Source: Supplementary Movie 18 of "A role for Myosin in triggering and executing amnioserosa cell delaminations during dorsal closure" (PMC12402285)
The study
The authors film the amnioserosa, an extra-embryonic tissue on the dorsal side of the living embryo, during dorsal closure. They alter non-muscle Myosin activity in it and examine how single cells leave the tissue (delaminate) and how this relates to caspase activity.

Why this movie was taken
To follow caspase activity when Myosin activity is raised throughout the tissue. AS-GAL4 drives constitutively active Myosin Light Chain Kinase (ctMLCK) and the caspase sensor Apoliner in the amnioserosa. Apoliner joins mRFP (red) to eGFP (green); when caspases cut it, the eGFP moves from cytoplasm to nucleus. The listed genotype also carries ECad:GFP, a cell junction marker, also green. Single panel. The printed clock runs from -40 to 152 min, about 2 min per frame; 0 min is when the two posterior spiracles first meet dorsally. Scale bar 10 µm.

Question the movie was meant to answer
Where and when, if at all, does the green signal become nuclear in this tissue as closure proceeds?

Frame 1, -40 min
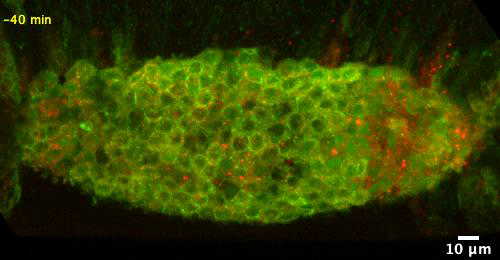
The amnioserosa is a single sheet of thin cells that covers the dorsal gap in the embryo, flanked by lateral epidermis. During closure its cells normally contract their apices through actomyosin and help draw the two epidermal flanks together; some delaminate early, and the rest are internalised and die. Here ctMLCK should raise Myosin activity throughout the sheet by phosphorylating its regulatory light chain, so the experiment asks whether that extra contractility comes with caspase activation, and where. Intact Apoliner is tethered to membranes; cleavage frees the eGFP half to enter the nucleus while mRFP stays behind, so a nucleus that stays dark for mRFP but fills with eGFP reports cleavage.

Forty minutes before the spiracles meet, the gap is still wide open, an ellipse a little over 200 µm long and 80 µm across. Neighbouring cells are only about 7-8 µm apart, compact for this tissue, which fits the precocious contraction and roughly halved apical area known for ctMLCK (PMC3997421). Most cells hold uncut sensor: eGFP and mRFP overlap in a rim around a dark, round nucleus. Roughly one nucleus in eight is already nearly as rich in eGFP as its rim, perhaps early cleavage or cytoplasm over the nucleus. mRFP predominates in patches at both ends, most strongly at the posterior one; the study's Apoliner embryo without ctMLCK has the same patches, so extra Myosin activity is not needed for them. No delamination can be judged from one frame.

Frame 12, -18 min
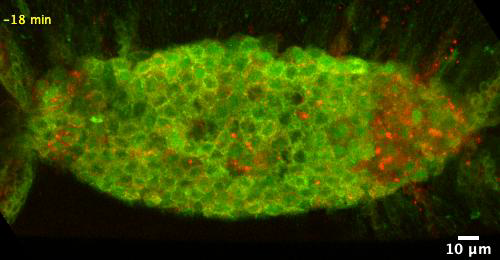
Caspases are probably switching on in part of the sheet: over these 22 minutes eGFP gradually enters more nuclei, mostly along one lateral margin, where nuclear eGFP nearly reaches the level of the surrounding rim. The same nuclei stay dark for mRFP, and just as sharply as at the start, so a shift in focal depth or cell rounding is unlikely to explain the change; release of eGFP from the membrane-bound mRFP half explains it better. Elsewhere many cells still show rims of uncut sensor around dark nuclei, so cleavage is scattered and cell by cell. The rise is gradual and already detectable by about -28 min.

The gap is no narrower, if anything 2-3 µm wider, so extra Myosin activity has not produced net closure yet. Resistance from the epidermis could balance it, or the cells may have contracted beforehand, as their compactness suggests. Toward the posterior end, a round, dim-rimmed profile about 12 µm across, with eGFP at its centre, becomes visible within the sheet, larger than the cells around it. The mRFP-rich patch at that end persists with brighter puncta, and similar puncta shift beneath or within the central sheet, perhaps debris or haemocytes. I cannot follow any cell leaving.

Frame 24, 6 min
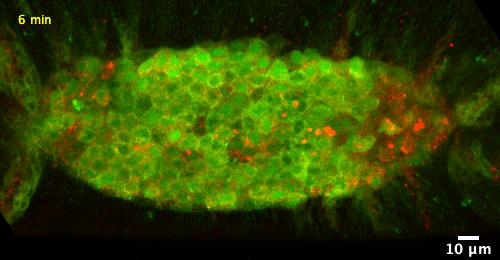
Caspase activity spreads from the leading lateral margin to the rest of the sheet. By now about half of the nuclei that can be resolved hold eGFP at close to rim level, up from about one in eight at -40 min, while mRFP still leaves those nuclei dark; the two halves of the sensor have therefore parted, as cleavage predicts. The leading margin remains ahead, but all parts of the sheet have risen. Many cells still show rims of uncut sensor, so the tissue is not responding in unison.

The round profile toward the posterior end loses its central eGFP and dims, as a dying or sinking cell might, though I see no extrusion. A cluster of mRFP-rich bodies leaves the posterior patch and passes right beside it into the adjoining sheet, changing shape on the way. Such movement strengthens the idea of haemocytes carrying debris, though passive movement remains possible. The sheet edge at that end becomes ragged, and a few eGFP-containing cells or fragments stand apart from it.

The gap shortens by roughly 15 µm, drawing in from both ends, but narrows by only about 4 µm. Even past spiracle contact, strong contractility has not brought the flanks together.

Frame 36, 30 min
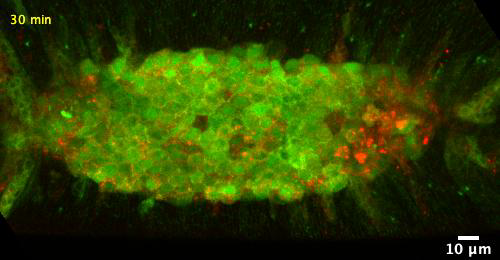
Caspase activation slows to near a plateau: the share of resolved nuclei filled with eGFP edges up only slightly beyond one half, and the leading margin still shows the clearest split, with eGFP inside nuclei and mRFP around them. Because mRFP continues to leave the nuclei dark, the loss of eGFP rims around dark nuclei mostly reflects cut sensor rather than cells rounding up or shifting in depth, though I would not call every filled cell caspase-positive.

The sheet is also losing uniformity. A dim spot among the central cells, already present before this interval, sharpens into a straight-sided polygon about one cell wide. Toward the posterior end, the place of the fading round profile becomes a dim, wedge-shaped hole from about 18 min. That sequence suggests a cell that lost its sensor or sank out of the sheet; the polygon may be a similar gap or a cell with little sensor. I see no cell leaving either site.

The mRFP-rich bodies keep rearranging and crowd against the sheet edge, as phagocytic haemocytes might. One eGFP-containing cell that seemed to be detaching there stays in contact and blends back into the sheet. The gap narrows by only about 5 µm, so closure remains slow.

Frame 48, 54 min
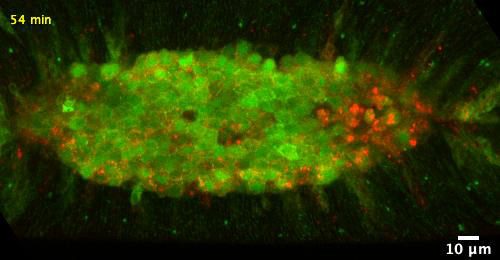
The amnioserosa adds little new caspase activity now; its sensor is already cut in many cells, and the sheet is losing its order. eGFP and mRFP no longer outline the same structures across most of the sheet, and much of the centre looks evenly filled with eGFP. Fewer nuclei can be resolved, probably as cells round or stack in depth, so new activation is harder to judge than before. Along the leading lateral margin, a few strongly filled cells round up and bulge from the edge, as dying or detaching cells might, though none separates.

The hole near the posterior end is entered by an mRFP-rich body by 34 min, which is still there at 54 min. This favours a true opening or thin spot over a cell with little sensor, and fits a haemocyte or debris filling it. The central polygon persists, becoming smaller and rounder late on, perhaps as neighbours contract around it. A second central dim spot, rimmed by mRFP puncta, also persists.

mRFP puncta grow more numerous along the margin opposite the leading one, and an mRFP-rich body now lies outside the sheet beside its anterior end. The gap narrows by about 5 µm.

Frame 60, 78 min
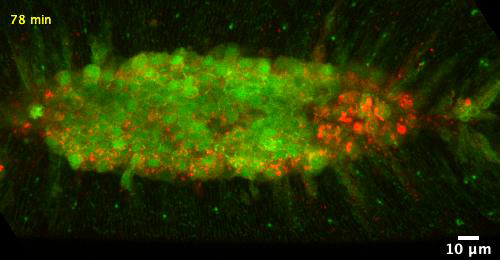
The sheet shows disorganisation rather than clear new caspase activation. Filled, rounded cells persist on both lateral margins and the share of eGFP-filled nuclei is little changed, though fewer can be resolved, as the outlined cell below the centre blurs into its neighbours. More mRFP puncta gather along the margin opposite the leading one, perhaps debris or membrane-bound remnants of cleaved sensor.

The central polygon shrinks and is gone by about 72 min, probably sealed by contracting neighbours or filled by a shifting cell. The hole near the posterior end stays open longer: its mRFP-rich body leaves by 58 min, and the bodies later crowd back, as motile haemocytes could. From about 60-70 min a few mRFP-rich bodies lie outside the open sheet, beyond the posterior tip and along the flanks. At the anterior end, a compact, very bright eGFP body that has been inside the sheet since the start becomes rounder and moves about 20 µm to the anterior tip between 68 and 78 min, suggesting a haemocyte or a detached cell.

A bulging cell on the leading margin flattens and bulges again, so bulging there need not mean detachment. The gap narrows by about 7 µm, slightly faster than before.

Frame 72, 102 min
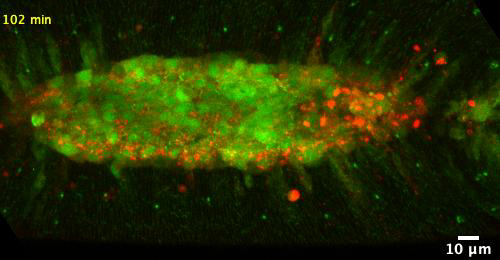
MRFP-rich bodies become more common outside the sheet, probably as haemocytes carrying sensor-containing debris, while the cluster at the posterior end keeps about the same number of bodies; they spread out within it rather than leave. One round body, about 6 µm across, appears outside the margin opposite the leading one at 80 min, between one frame and the next, so it probably moved into view from another depth; it then shifts only a few micrometres. Others appear on the flanks near the posterior end from about 86-90 min. Freely drifting fragments are possible, but independent movement fits motile cells better.

Caspase activation shows no clear new wave. Filled eGFP centres persist, few dark nuclei can be resolved, and crowding keeps the readout uncertain. The long-standing central dim spot with mRFP puncta shrinks and fades by about 100 min, so this gap or sensor-poor patch also closes over. Near it, closer to the mRFP-rich margin, a narrow dark slit starts to appear.

The bright body at the anterior tip compacts into a cup, perhaps a dying cell, and travels no further. The leading margin smooths and the gap narrows by about 8 µm: closure continues slowly.

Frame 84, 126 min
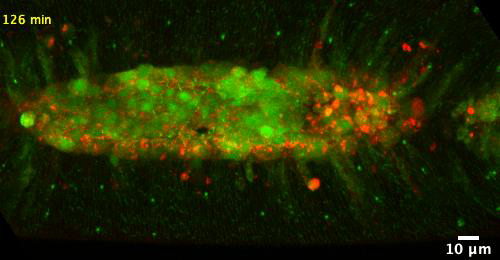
The amnioserosa opens locally while closure continues at its steady pace, the gap narrowing by about 8 µm with no shortening. The dark slit beside the mRFP-rich margin persists and sharpens into a hole about 5 µm across, and another opening widens from about 110 min where the sheet meets the posterior cluster. Cell loss or local thinning could produce these. Tearing by excess contraction is possible but less favoured: in other ctMLCK embryos the amnioserosa recoils less than wild type when cut (PMC3997421), and in this study's ctMLCK embryo with ECad:GFP alone the junctional mesh stays continuous at these times.

The mRFP-rich bodies at the posterior end draw into a tight cluster, many with some eGFP, consistent with haemocytes or rounded sensor-containing remnants. The round body outside the margin moves about 9 µm along the embryo while the epidermis beneath it hardly shifts, which favours a motile cell.

Caspase activity probably persists. Several solid eGFP discs stand out, and a bright patch to the posterior of the new hole compacts into a ball by 126 min, perhaps a dying cell. The cup-shaped cell at the anterior tip rounds up and moves about 5 µm outward, partly carried by the sheet, whose tip shifts about 3 µm the same way.

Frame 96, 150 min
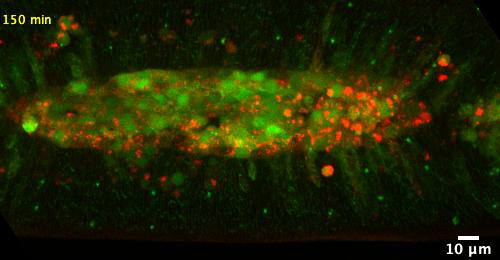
The amnioserosa keeps losing continuity, and mRFP-rich bodies that had clustered at the posterior end now spread into it. From about 134 min the cluster loosens, and bodies 3-4 µm across appear among the central cells and around the hole. They are probably haemocytes clearing debris, or rounded remnants of dying cells. The central hole becomes an irregular slit, while the opening beside the cluster largely fills with bodies and eGFP-containing cells.

Bodies carrying both eGFP and mRFP also become more evident beyond both lateral margins, including a round eGFP body beyond the margin opposite the leading one from about 138-140 min. That fits phagocytes carrying sensor, though I do not see engulfment. The round motile body moves about 9 µm, of which about 4 µm is the flank's own shift.

The bright rounded cell at the anterior tip moves about 9 µm inward by 134 min, then returns by 146 min, while the sheet beside it shifts by less than about 2 µm; it is therefore moving over or under the sheet, as a motile or loosely attached cell could. Scattered eGFP-filled nuclei persist without a synchronous wave. The gap narrows by another 4-6 µm to about half its starting width. Closure is late rather than necessarily failed: the study's unperturbed ECad embryo has sealed by 150 min, whereas its other ctMLCK embryo is still finishing at 172 min.

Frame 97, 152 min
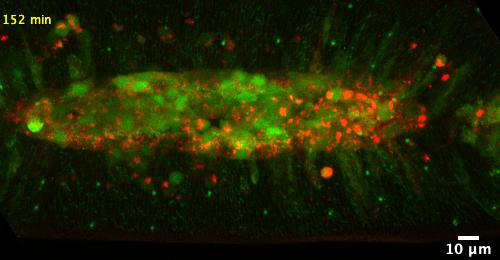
Over these last two minutes the amnioserosa shows no new caspase activation. The same solid eGFP discs persist along the leading margin and in the centre, as expected for sensor that has already been cut. Several mRFP-rich bodies shift by 1-2 µm in different directions, while a bright eGFP disc beside them barely moves. They are therefore not simply carried by the sheet, which fits motile haemocytes, though loose remnants remain possible. The bright rounded cell at the anterior tip moves inward by about 2 µm, while nearby sheet cells hardly move, so tissue movement alone does not explain this step.

The central slit remains and the gap is still about 40 µm wide, so closure is incomplete. Across the movie, nuclear eGFP rose from about -28 min, first along one lateral margin, reached about half the resolved nuclei by 8 min and changed little afterwards. In the study's Apoliner embryo without ctMLCK, nuclear eGFP rises mainly after 0 min, roughly 45-60 min later on the same clock. Raised contractility therefore probably brings caspase activity forward, but with one embryo of each kind compared here this is an association, not proof of cause.

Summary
The amnioserosa is an extra-embryonic sheet whose contraction normally helps draw the epidermal flanks together. Here ctMLCK should raise Myosin activity throughout it, while Apoliner reports caspase cleavage as eGFP entering nuclei and mRFP staying outside. At -40 min the cells are already compact, and most show both halves in rims around dark nuclei, implying mostly uncut sensor. From about -28 min eGFP fills nuclei, first along one lateral margin, then in all parts of the sheet; by 8 min about half of the resolved nuclei are filled, and the share changes little afterwards. mRFP keeps leaving these nuclei dark, so cleavage explains this better than focus or cell rounding. The sheet loses order: a central polygon and a dim spot disappear by about 72 and 100 min, a hole near the posterior end forms from about 18 min where a round eGFP-containing profile had faded, and a slit from about 100 min becomes a lasting hole. mRFP-rich bodies, probably haemocytes or dying-cell remnants, cluster at the posterior end, are seen increasingly outside the sheet from about 60 min, and spread within it after 134 min. The gap narrows from about 80 to 40 µm but remains open at 152 min.

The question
Nuclear eGFP appears first along one lateral margin from about -28 min and then spreads patchily through the sheet, without a synchronous wave, mostly before 8 min. The best evidence is that nuclear eGFP rises from about 0.8 to 0.95 of the rim level between -40 and 8 min while nuclear mRFP stays at about 0.65. A few cells may already have cut sensor at -40 min. After about 54 min fewer nuclei can be resolved, so late activation is uncertain. In the study's Apoliner embryo without ctMLCK, nuclear eGFP rises mainly after 0 min and comes close to the same level at about 44-56 min, so ctMLCK is associated with activation some 45-60 min earlier. One embryo of each kind cannot prove that Myosin causes this, and nuclei also fill in the embryo with lowered Myosin activity (MbsN300), some at its anterior end by about 0 min. No link to delamination can be made, because I could not follow a cell leaving.

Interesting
First, nuclear eGFP begins along one lateral margin. This could reflect uneven tension or driver expression. Focus or tilt is less likely, because mRFP contrast does not change. Confidence is moderate that the margin leads in this embryo, low for the cause; several embryos and laser cuts comparing tension at both margins would test it.

Second, mRFP-rich bodies cluster at the posterior end, move independently, and later appear beyond the margins, some also carrying eGFP. They may be haemocytes clearing sensor-containing cells; embryonic macrophages are known to engulf apoptotic corpses (PMC7262594). Similar bodies gather in the embryo without ctMLCK, so they are not a response to extra Myosin activity alone. I am fairly confident that some move independently of the sheet, less so of their identity. A haemocyte marker, and haemocyte ablation, would test this.

Third, the cells are contracted early yet closure is slow: an unperturbed ECad embryo of this study has sealed by 150 min, when this gap is still open. In other ctMLCK embryos the cells contract early, then more slowly than wild type from 40 min, and may transmit tension poorly (PMC3997421). Cell loss during closure may add to this, since local gaps appear here, although dim gaps also open briefly in the embryo without ctMLCK. Confidence is moderate for slow closure, low for the cause of the gaps. Membrane-labelled z-stacks with and without the caspase inhibitor p35 would help separate death from mechanical tearing.

